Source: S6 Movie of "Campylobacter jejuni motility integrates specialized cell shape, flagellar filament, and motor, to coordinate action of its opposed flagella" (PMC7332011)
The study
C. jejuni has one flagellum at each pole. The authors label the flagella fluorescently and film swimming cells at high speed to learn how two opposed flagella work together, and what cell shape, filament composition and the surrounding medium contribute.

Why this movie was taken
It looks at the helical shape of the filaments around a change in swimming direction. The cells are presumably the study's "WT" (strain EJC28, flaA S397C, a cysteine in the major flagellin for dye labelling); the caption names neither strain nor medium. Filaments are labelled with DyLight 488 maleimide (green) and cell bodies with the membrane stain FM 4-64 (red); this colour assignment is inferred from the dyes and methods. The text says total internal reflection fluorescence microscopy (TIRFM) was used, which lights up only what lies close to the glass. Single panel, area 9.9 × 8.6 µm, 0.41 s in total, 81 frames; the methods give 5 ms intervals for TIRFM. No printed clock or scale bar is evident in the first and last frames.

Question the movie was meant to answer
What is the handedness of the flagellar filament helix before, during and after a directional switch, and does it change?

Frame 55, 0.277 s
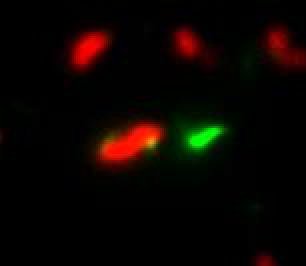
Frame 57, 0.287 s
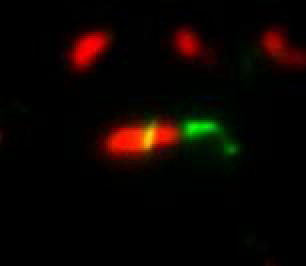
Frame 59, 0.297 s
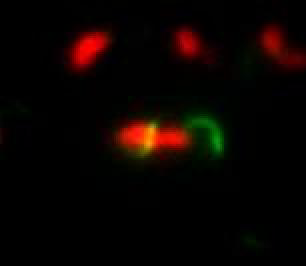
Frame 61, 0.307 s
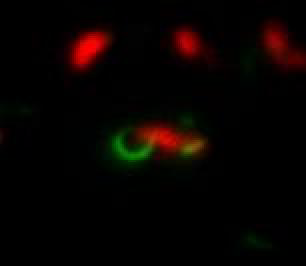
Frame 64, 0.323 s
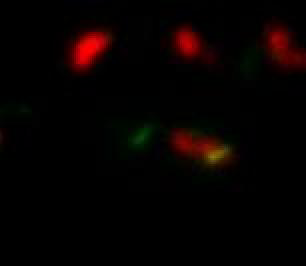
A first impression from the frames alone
The cell turns by roughly 30 degrees while its filaments exchange roles, so the reversal is not a simple retrace. Seen: before the switch the second swimmer runs along a line tilted about 15 degrees one way. After the switch its path is tilted by a similar angle the other way, so it misses its old track by roughly 30 degrees. The body axis swings mainly between 0.277 and 0.302 s, when the projecting filament flattens, arches to one side and folds back. The leading end turns toward the side on which the arch bends. Later path and axis agree, so this is not just rolling of a helical body. Inference: the off-axis filament acts as a brief steering element, so the exchange may give a nearly 180-degree reverser a way to explore new headings. Established: in Vibrio, buckling of the hook produces a turning flick. Here the whole filament appears to bend, and at the leading pole. The notes do not describe this turn.

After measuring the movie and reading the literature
Bacterium turns when its two flagella swap roles
In the two filmed exchanges that could be measured, this bacterium with a tail at each end backed up roughly along its old track while swapping which tail is wrapped, then pivoted by tens of degrees, a change of course the source paper already calls a tumble.

The test that the steering claim needs, turn side and size against arch shape over many switches in 3D, cannot be run here. Only two wild-type exchanges could be measured, and in S6 several measurements go against the arch acting alone.

Campylobacter jejuni swims with one flagellum wrapped around its body at the front and another pushing behind, and reverses by exchanging those roles. The first reader noticed that the S6 cell does not return along its old track and proposed that the arched filament at the new front steers it.

The turn is real (one event). Path direction goes from 196° to 343°, missing retrace by 33°, and the body axis from +14° to −15°, against a wobble of 2–3°. Neighbours and thresholds do not explain it. The body dims far beyond bleaching, so it also tilts or leaves the glass and the angle is a projection.

The sequence differs from the report. The cell reverses at frames 51–52 and backs up along its old track for about nine frames at half speed. Its axis swings first to +26°, then about 42° the other way in 36 ms. Most of this is done when wrapping of the right filament is only just visible, at frame 60.

S5 shows the same order: back-up with the axis near 65°, then a fall to about 15° in roughly 10 ms, missing retrace by 41–55° depending on the window. Against a simple two-stage picture, S5's axis also swings by over 40° before reversal. In S11, straight cells that do not unwrap miss by 2–9° in three reversals, probably of one cell, but shape and switch mode differ too.

Steering by the arch alone is weakly supported. A similar hooked filament at frame 50 goes with no turn; the axis moves before the arch is clear; and the centre shifts about 2.5 pixels away from the arch side, where a rough estimate for a push at one end gives 10 the other way. The leading end does turn toward the arch, so a contribution is not excluded. A couple from both off-axis filaments is my inference.

The paper already covers the main point. Fig 2 calls the exchange a tumble that changes swimming direction and shows the angled exit, and the S11 legend says unwrapping cells change trajectory significantly. A model of polar flagella credits wrapping with reorientation, and H. suis shows related transitions. What is added is two turn angles and the order back-up then pivot.

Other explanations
1. The arched filament at the new leading pole steers alone (first reader), about 15%. The needed test, turn side and size against arch over many switches, could not be run. For: the leading end turns to the side the arch bends (frames 57–59) and the fast swing overlaps it (1 of 1 in S6). Against: (a) a similar down-hooked filament at frame 50 goes with a steady axis (10.4°, then 9.3°). (b) The axis moves from frames 52–55 and the clockwise swing starts at 55–56, before the arch is clear at 57–58; this meets the reader's own refutation "axis rotation that begins before the filament bends", though the filament is blurred then. (c) For a rod pushed sideways at one end (rough drag estimate, inference) a 42° swing should shift the centre about 10 px toward the force; measured about +2.5 px, away from the arch side. This ignores glass, tilt and filament drag.
2. The unwrapping filament steers alone, about 15%. For: C-curl at frames 60–62 and the right sign of sideways shift. Against: the curl is clear only after most of the swing; in S5 this filament sticks out sideways in frames 46–58 with no net turn.
3. Curved swimming near glass, about 5%. Paths before and after are straight (residual 0.6 and 0.35 px) and the turn abrupt.
4. Projection of a 3D turn: very likely contributes to the angle (dimming).
5. Hook buckling as in Vibrio: cannot tell; hooks are not resolved.

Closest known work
Nearest: PMC7332011 (source; passages and Figs 2–4 opened). Same cells and exchange; tumble and trajectory change stated. Left as new: angles for two events and the back-up-then-pivot order.
PMC9021275 (opened, passages): model in which wrapping plays a significant role in reorientation; with a fixed pause duration the turn angle does not depend on pause start but the longitude does. One pole, simulation.
PMC6158295 (opened, passages): Helicobacter suis, bipolar bundles, wrapped/extended transitions of 131±47 ms, more reorientations when both are extended or both wrapped; no per-exchange turn angle in the passages read.
Abstract openings only: PMC5711944 (Pseudomonas putida push, pull, wrap), PMC7522084 (E. coli forward/backward swimming, average turn 150°), PMC8478464 (Vibrio cholerae 3D tracking).

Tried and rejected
Automated search of S2 for more reversals: one hit (frame 345), rejected on viewing because one cell leaves at the image edge and another enters. Failing to find others is not evidence of absence: the search had no positive control there. Time-coloured S2 projections were too crowded. S7 showed only straight runs in the frames viewed. S8 (ΔcheY) was viewed, not tracked. Turn side against arch side could not be tested: both WT turns are clockwise in the image, which with n=2 says nothing. My earlier stronger link between pivot and wrapping was narrowed after checking S6 timing. S11 does not isolate wrapping, since shape and switch mode differ.

